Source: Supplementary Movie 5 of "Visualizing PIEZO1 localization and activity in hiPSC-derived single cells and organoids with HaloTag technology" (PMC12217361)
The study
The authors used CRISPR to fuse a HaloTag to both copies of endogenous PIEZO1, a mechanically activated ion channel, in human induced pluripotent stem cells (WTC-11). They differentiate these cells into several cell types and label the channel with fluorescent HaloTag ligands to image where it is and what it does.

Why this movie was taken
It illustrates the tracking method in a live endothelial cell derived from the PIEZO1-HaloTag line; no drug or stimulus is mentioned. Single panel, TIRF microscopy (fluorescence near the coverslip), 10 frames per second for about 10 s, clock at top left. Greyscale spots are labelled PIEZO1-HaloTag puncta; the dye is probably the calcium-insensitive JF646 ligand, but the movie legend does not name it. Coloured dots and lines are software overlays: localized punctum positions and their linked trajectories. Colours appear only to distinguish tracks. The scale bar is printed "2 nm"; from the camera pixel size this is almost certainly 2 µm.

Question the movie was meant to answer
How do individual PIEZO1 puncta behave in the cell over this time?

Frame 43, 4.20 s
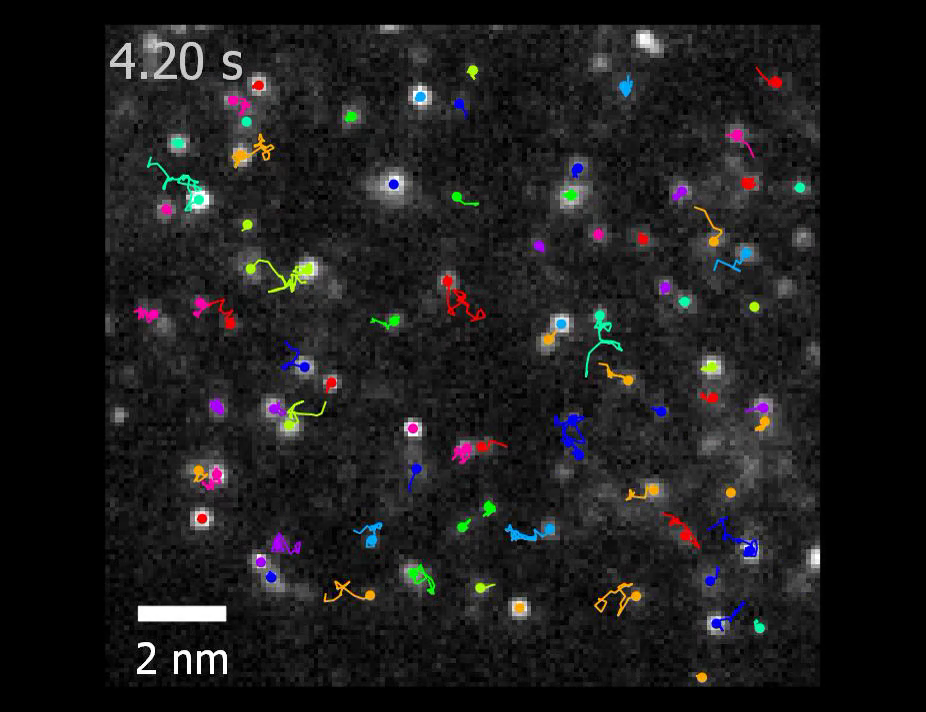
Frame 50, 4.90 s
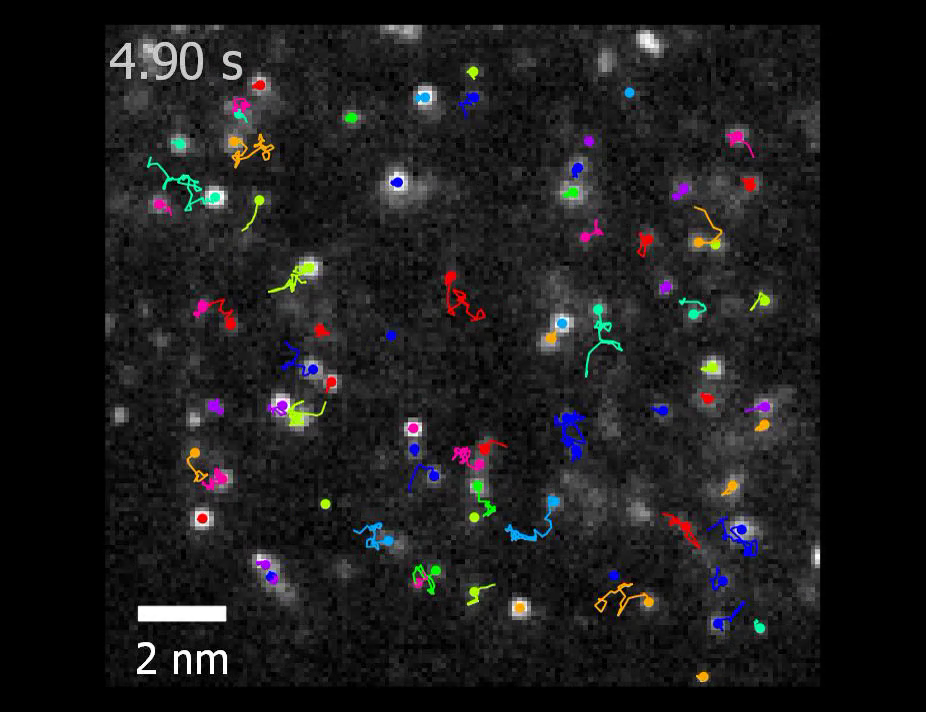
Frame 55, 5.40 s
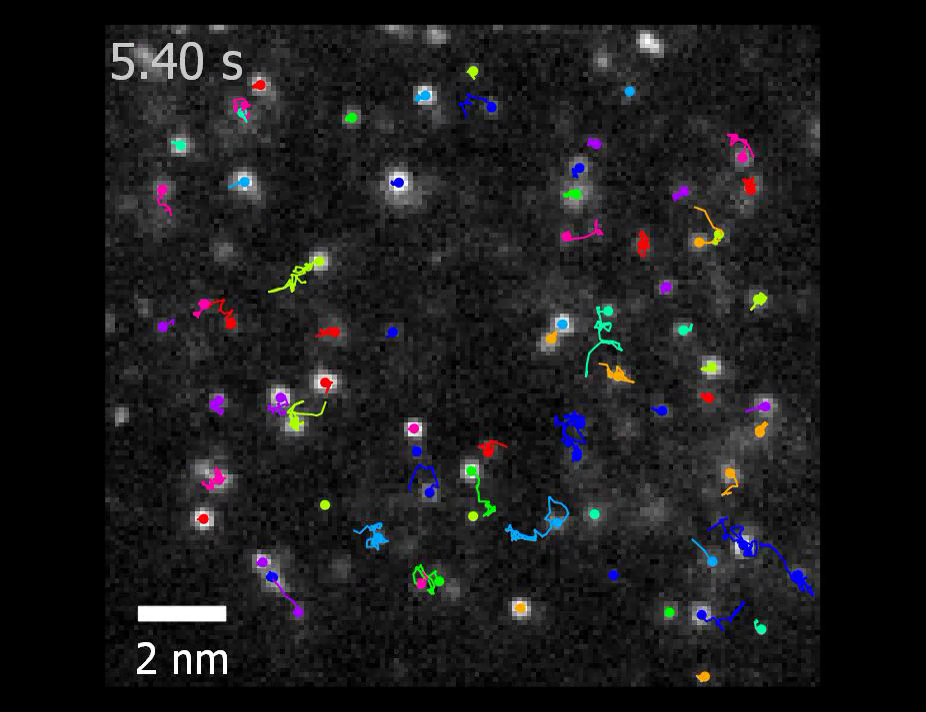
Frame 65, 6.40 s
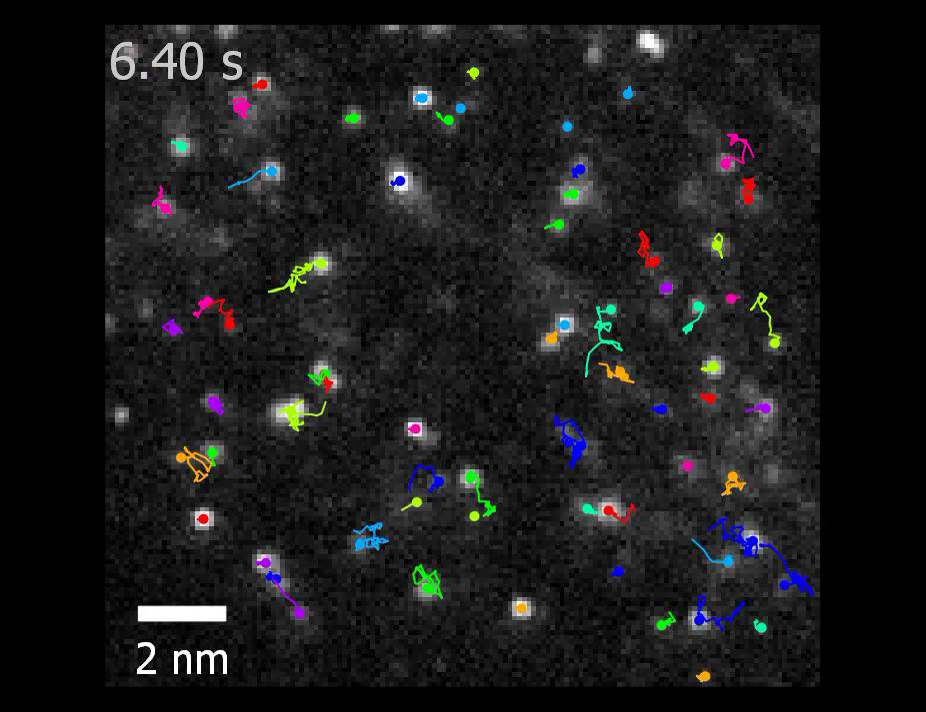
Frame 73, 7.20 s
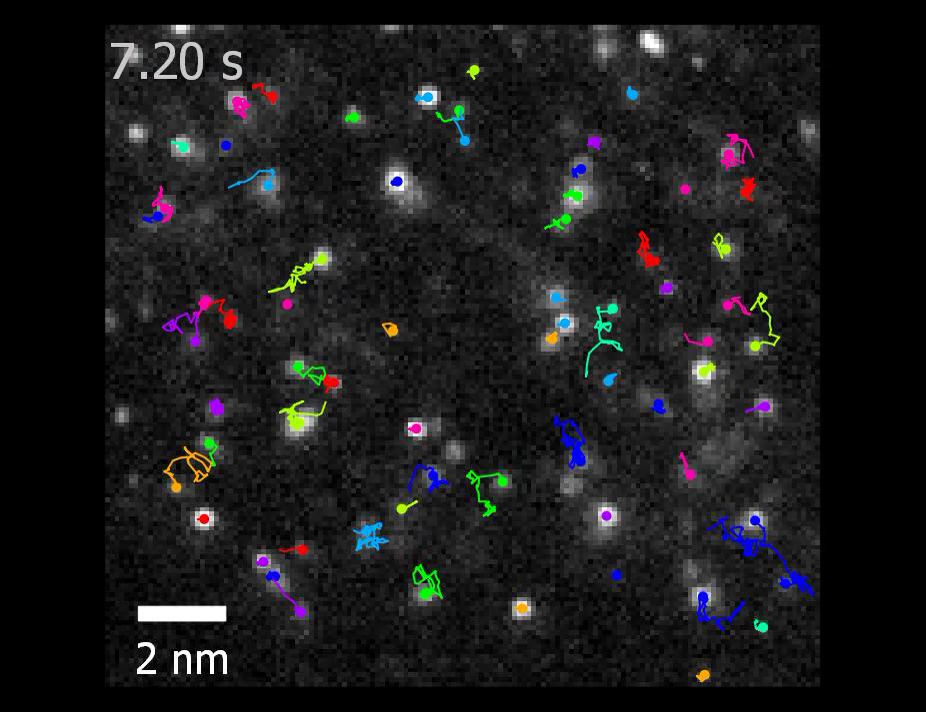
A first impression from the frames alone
The bright PIEZO1 signal makes a nearly straight run of about 2 µm in 2 s, then stops for about 4 s. The notes report this as separate short displacements. Joined across the relinked track, the bright signal advances the same way at every sampled time from 3.9 to 5.9 s, at roughly 1 µm/s, after wandering with little net progress from about 1.6 to 3.9 s. It then stays near its stopping point to the end. Most other mobile puncta turn back on themselves. That speed is within the range known for microtubule motors, so a PIEZO1-bearing vesicle delivered along a filament and then docked is possible. Diffusion can also produce one straight stretch by chance, and the track changes near 5.0 s.

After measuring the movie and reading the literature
One bright PIEZO1 spot runs straight, then stops
In one endothelial cell, one bright spot of the force-sensing channel PIEZO1 wandered, moved about 2 µm almost straight in 2 s in bursts, dimmed, and then stopped; this single event cannot separate motor transport from an unusually straight random walk.

The tests that would show motor transport - a microtubule marker, nocodazole, an impermeant ligand - are not available here, and the one repeat test that could be run came out negative. What follows is one event: one punctum in one cell.

The first reader's observation holds up. A very bright PIEZO1-HaloTag spot wanders for about 4 s with a diffusion coefficient near 0.1 µm2/s. Between frames 40 and 60 it travels 2.18 µm with straightness 0.77, 16 of 20 steps forward and sideways excursions of at most 0.12 µm. The authors' overlay and my own fit agree. It then sits still to within about 25 nm per axis for frames 59-72, the size of the reported localization error.

Two details change the description. The motion is not a steady 1 µm/s but bursts of 1-3 µm/s separated by near-pauses. And the pause is clean only for about 1.4 s; later a second spot overlaps it and the track shifts and returns.

The track change near 5.0 s is a linking break, not a change of object. The step is 0.41 µm, more than the authors' three-pixel limit, and light vanishes at the old position as it appears at the new one. The spot dims by about half across the run: bleaching, loss of a partner, or depth are all possible.

Is it directed? Simulated diffusion with camera blur covers the distance in some window in 4-10% of tracks, but equally far and equally straight in only about 0.1%. With many tracks and a window chosen by eye, I estimate a field-wide chance near 5-10%. Step correlation is short. Of 114 relinked fragments in this movie none comes close. In the endothelial movie one window in 38,350 met the criterion, no more than shuffled steps give, although 27 of 30 implanted steady runs were recovered. Bursty runs could be missed there. The keratinocyte movie gave one uninspected candidate.

Seen: one punctum changing from mobile to immobile after a straight stop-go run. Untested: why. Heterogeneous diffusion followed by capture is favoured; a docking vesicle remains at about 0.3.

The source paper sorts puncta into mobile and immobile and reports sub-Brownian ensemble motion (Fig. 2); I found no mention of such a run. The nearest paper opened reports within-track heterogeneity and overall subdiffusion. The useful next test is to relink the authors' 40 videos with a larger radius and count such runs, then repeat with nocodazole.

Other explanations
1) Motor-driven vesicle that runs and docks (about 30-35%). For: superdiffusive 2 s (exponent 1.68), bursts of 1-3 µm/s with pauses, sideways excursions 0.12 µm or less, abrupt stop, very bright, D about three times the paper's mobile mean of 0.029. Against: one event, no marker, short step correlation, no clear repeat in ECs. Dimming fits depth change, bleaching or loss of a partner; docking nearer the glass would rather brighten it.
2) Two puncta joined by mistake (about 5%). At 50/51 excluded in pixels. A dimmer spot touches it at frames 38-41, but the bright one leaves and the dim one stays as its own track. Overlap after frame 73 affects the tail only.
3) Drift (under 2%): a neighbouring immobile spot stays put throughout (by eye).
4) Tracker or saturation artefact (under 2%): independent fit agrees with overlay.
5) Membrane flow or diffusion along a channel in the actin cortex (about 5%): not tested.

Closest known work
Nearest, opened: PMC12820997, tracking of endogenous PIEZO1-tdTomato in mouse cells. Same: mobile and immobile classes, broad single-track exponents, heterogeneity within trajectories. Differs: concludes subdiffusion in every condition; directed motion is cited for ORAI1 and MEC-2, not reported for PIEZO1 in the passages read. Left as new: one timed straight run ending in a stop, of unknown cause.
Not opened, search entries only: PMC9750178, Piezo1 in red cells, confined diffusion with hopping; PMC4195697, insulin granules in TIRF with stationary, diffusive and directed modes; PMC10662051, motor-driven vesicles with runs, pauses and reversals.
No search returned a live PIEZO1 motor run; the search covers titles and abstracts only.

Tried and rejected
Joining of two puncta at 50/51 (rejected in raw pixels). Brownian simulation without motion blur overstated the straightness p values; redone with blur. MSD exponent alone is weak: the best sliding window in Brownian tracks reaches 1.68 in 3%. Shuffling this track's own steps gave p 0.004 for straightness and 0.018 for distance, before any correction for picking the track. The fastest 0.9 s (1.46 µm, straightness 0.91) is matched in both by 0.7% of Brownian tracks, and another fragment in this movie is equally straight over 0.9 s though shorter (0.93 µm). Against my reading of chance: joint 2 s test about 0.1%. Scripts failed or used a wrong dot template in checks. NSC result discarded for calibration.

